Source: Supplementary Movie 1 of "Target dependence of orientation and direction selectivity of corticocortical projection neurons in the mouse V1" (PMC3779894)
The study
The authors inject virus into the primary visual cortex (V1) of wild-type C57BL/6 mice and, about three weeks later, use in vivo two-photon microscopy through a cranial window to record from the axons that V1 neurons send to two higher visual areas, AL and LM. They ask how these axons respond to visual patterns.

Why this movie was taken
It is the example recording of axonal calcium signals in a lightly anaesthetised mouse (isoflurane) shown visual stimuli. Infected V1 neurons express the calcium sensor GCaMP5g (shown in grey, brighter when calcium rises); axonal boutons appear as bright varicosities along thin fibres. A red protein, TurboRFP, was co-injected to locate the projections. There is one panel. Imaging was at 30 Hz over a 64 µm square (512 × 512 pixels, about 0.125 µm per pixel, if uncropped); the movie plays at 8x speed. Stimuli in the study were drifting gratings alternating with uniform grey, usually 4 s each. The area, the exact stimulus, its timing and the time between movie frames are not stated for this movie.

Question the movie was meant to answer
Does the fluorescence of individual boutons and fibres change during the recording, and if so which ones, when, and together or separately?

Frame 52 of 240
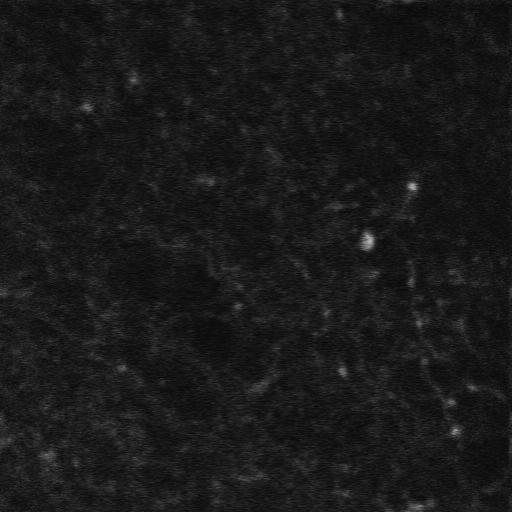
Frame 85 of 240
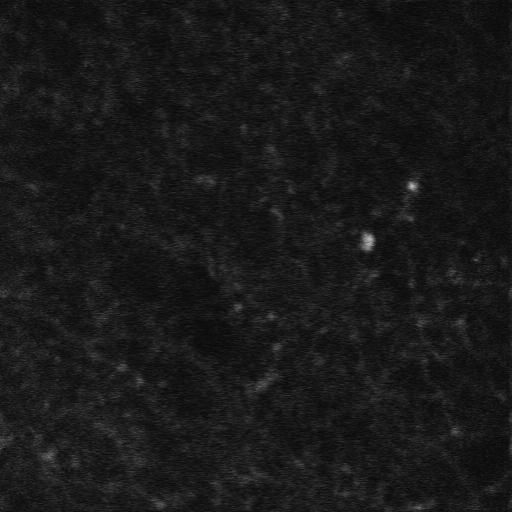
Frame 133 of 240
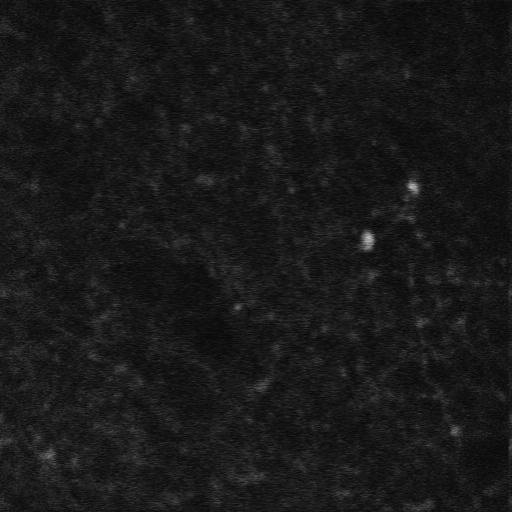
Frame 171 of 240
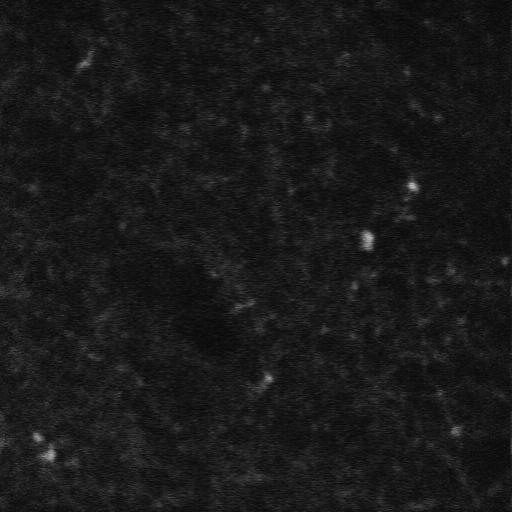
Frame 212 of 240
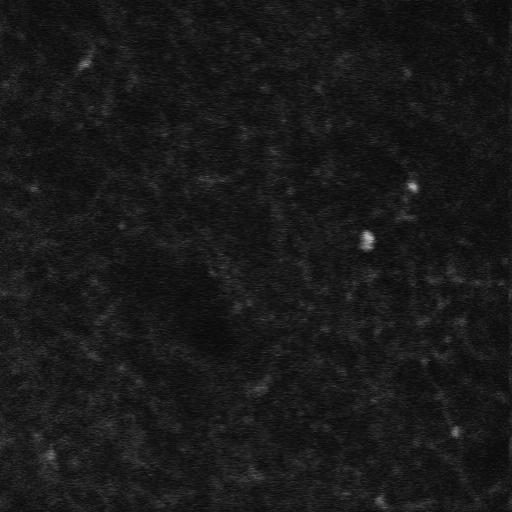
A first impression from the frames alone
The beaded axon's strongest response moves one step earlier in the repeating sequence. Seen: the kymograph and notes put the largest transients near frames 24, 72, 112, 160 and 208. Those gaps are 48, 40, 48 and 48, so the favoured step changes from position 24 to position 16 of the 48-frame cycle between the second and third repeats. Uniform focal loss would scale all responses of one axon and would not re-rank them. Inference: adaptation, a change in anaesthetic state, history effects in a fixed-order sequence, or true drift of tuning in the parent V1 neuron. A second axon overlapping the bouton could mimic it. With five repeats, response variability is also a serious alternative.

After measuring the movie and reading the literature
One axon's favourite pattern shifts during the recording
Over five repeats of a six-step visual sequence, one nerve fibre's largest total response slid from the third step to the second in all its measured swellings, but with five repeats and one fibre this may be ordinary response variability.

What cannot be tested comes first. There is one movie, one such axon, five repeats and no stimulus log, so the cause is open. In peak height the shift is weak: shuffling the repeats gives p between 0.15 and 0.31 in four of five boutons, with only the second below 0.05. In response area, which includes duration, it is clearer (p 0.001 to 0.056), but these boutons are one cell and the two steps were picked after viewing.

What is seen is nevertheless solid. The field responds every eight frames and its pattern recurs every six steps. In the first repeat the beaded axon's response to step three is about twice that to step two. In the last the reverse holds. The index falls in every repeat, for example 0.34, 0.14, -0.11, -0.25, -0.26 in the third bouton. It is a slide rather than the jump first described, caused mainly by loss at steps three and four, with step two rising slightly. The faint tail is the exception to the strict order.

Imaging faults do not explain it. Drift is 0.15 pixel or less. The lowest bouton, on which the finding rested, is clipped in its brightest frames, but three unclipped boutons agree. So does a detached bouton with the same time course (r = 0.98), which excludes a second fibre beneath one bouton. Nor did the stimulus order slip: 575 sites off the axon identify the step correctly in 29 of 30 left-out cases.

How special is this axon? Of 26 clusters preferring step two or three, one falls strictly through all five repeats and three flip preference after the second. One of those three is a neighbouring horizontal fibre that could be a branch. Unclustered off-axon sites lean the same way, but the lean is not significant once clustered and cleared of sites resembling the axon. Ordinary variability is therefore the leading account, with adaptation second.

The only six-condition experiment in the Methods uses six spatial frequencies, so I infer that the steps are these. The Methods state pseudorandom orders while this movie repeats a fixed one. All six figures show averages or anatomy, and none shows separate repeats.

The nearest paper opened follows mouse V1 cell bodies over weeks, where some change preferred spatial frequency. Adaptation also shifts V1 tuning. Only the minutes-long time scale and the agreement along one output axon are left as new, for one axon.

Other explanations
1. Ordinary variability with a post-hoc step pair. For: five repeats; weak in peaks; step-3 and step-4 areas vary most (CV 0.47, 0.57 against 0.12 at step 2); clustered off-axon sites show no significant shift. Against: ordered in five of five repeats; area p 0.001-0.056. About 55%.
2. Adaptation in a fixed sequence. For: loss at steps 3-4, mostly after repeat 1; off-axon sites preferring step 3 are also lower in repeats 4-5 (0.95, 1.06, 1.04, 0.59, 0.74, n = 19). Against: step 2 does not fall; step-4 and step-5 sites do not fall steadily. About 25%.
3. State or anaesthesia change. For: the horizontal fibre moves too; early > late in 18 of 26 step-2/3 clusters. Against: no significant population shift after excluding sites resembling the axon. About 12%.
4. Overlapping second fibre. Against: all boutons, shaft and the detached bouton agree. About 2%.
5. Focus, bleaching, clipping. Proximal boutons dim and distal ones brighten, but unclipped boutons re-rank alike. About 3%.
6. Stimulus order swapped. Against: 29 of 30 steps decoded correctly. About 1%.
7. Eye movement: not testable. About 2%.

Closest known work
Nearest opened: PMC6191427 (keyword passages). Mouse V1 somata over 1-2 weeks; 76% keep preferred spatial frequency and 27 of 154 shift by more than 0.0125 cpd. Same: single-cell change in preferred stimulus. Differs: days, awake, cell bodies. 
PMC3969249 (opened, passages): adaptation shifts V1 spatial-position tuning away from the adaptor. Differs: biased ensembles, position.
PMC3662720 (opened, passages): 12 min adaptation shifts orientation preference in anaesthetised mouse V1; cites Bouchard 2008 and Marshansky 2011 for SF adaptation in cat (not opened).
PMC3789212 (opened, passages): SF-specific contrast adaptation in mouse V1.
PMC8397766 (opened, passages; abstract): grating responses stable across sessions.
Abstracts only: PMC4338011, PMC10121715, PMC4534383. Glickfeld 2013 not opened.
Left as new: only that the change appears within minutes and alike in all measured boutons of one projection axon. Eight searches found no such report; that is not proof of absence.

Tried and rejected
Single jump between repeats 2 and 3: rejected, the area index slides throughout. Clipping: real in the lowest bouton, absent in b1-b3. Second fibre: rejected. Sequence slip or swap: rejected, 29 of 30 decoded.
Went against a tuning shift: peak-based trend not significant in 4 of 5 tested boutons; off-axon clusters preferring step 2 or 3 not significant, p 0.12-0.90 over thresholds; repeats 1-2 against 3-5 ranks only 2 of 10 splits for b1-b3, 1 of 10 for the lowest bouton and horizontal fibre; the tail is not monotone; the tuning centroid changes mainly between repeats 1 and 2, then stays flat.
Went against a purely single-axon effect: unclustered off-axon sites preferring step 2 or 3 (n = 32) gave median I 0.12, 0.13, -0.04, -0.16, -0.07; (147,150) and (99,328) also favoured step 3 in repeat 1 and step 2 afterwards; steps 3/4 index falls in 31 of 47 clusters.
Chance level: 11 of 221 adjacent-step tests were fully monotone against 3.7 expected, tests not independent.
Unresolved: whether the horizontal fibre is a branch of the same cell. Same trend (0.33, 0.03, -0.29, -0.48, -0.43), but it lags about one frame (r 0.78) and is silent at step 1.

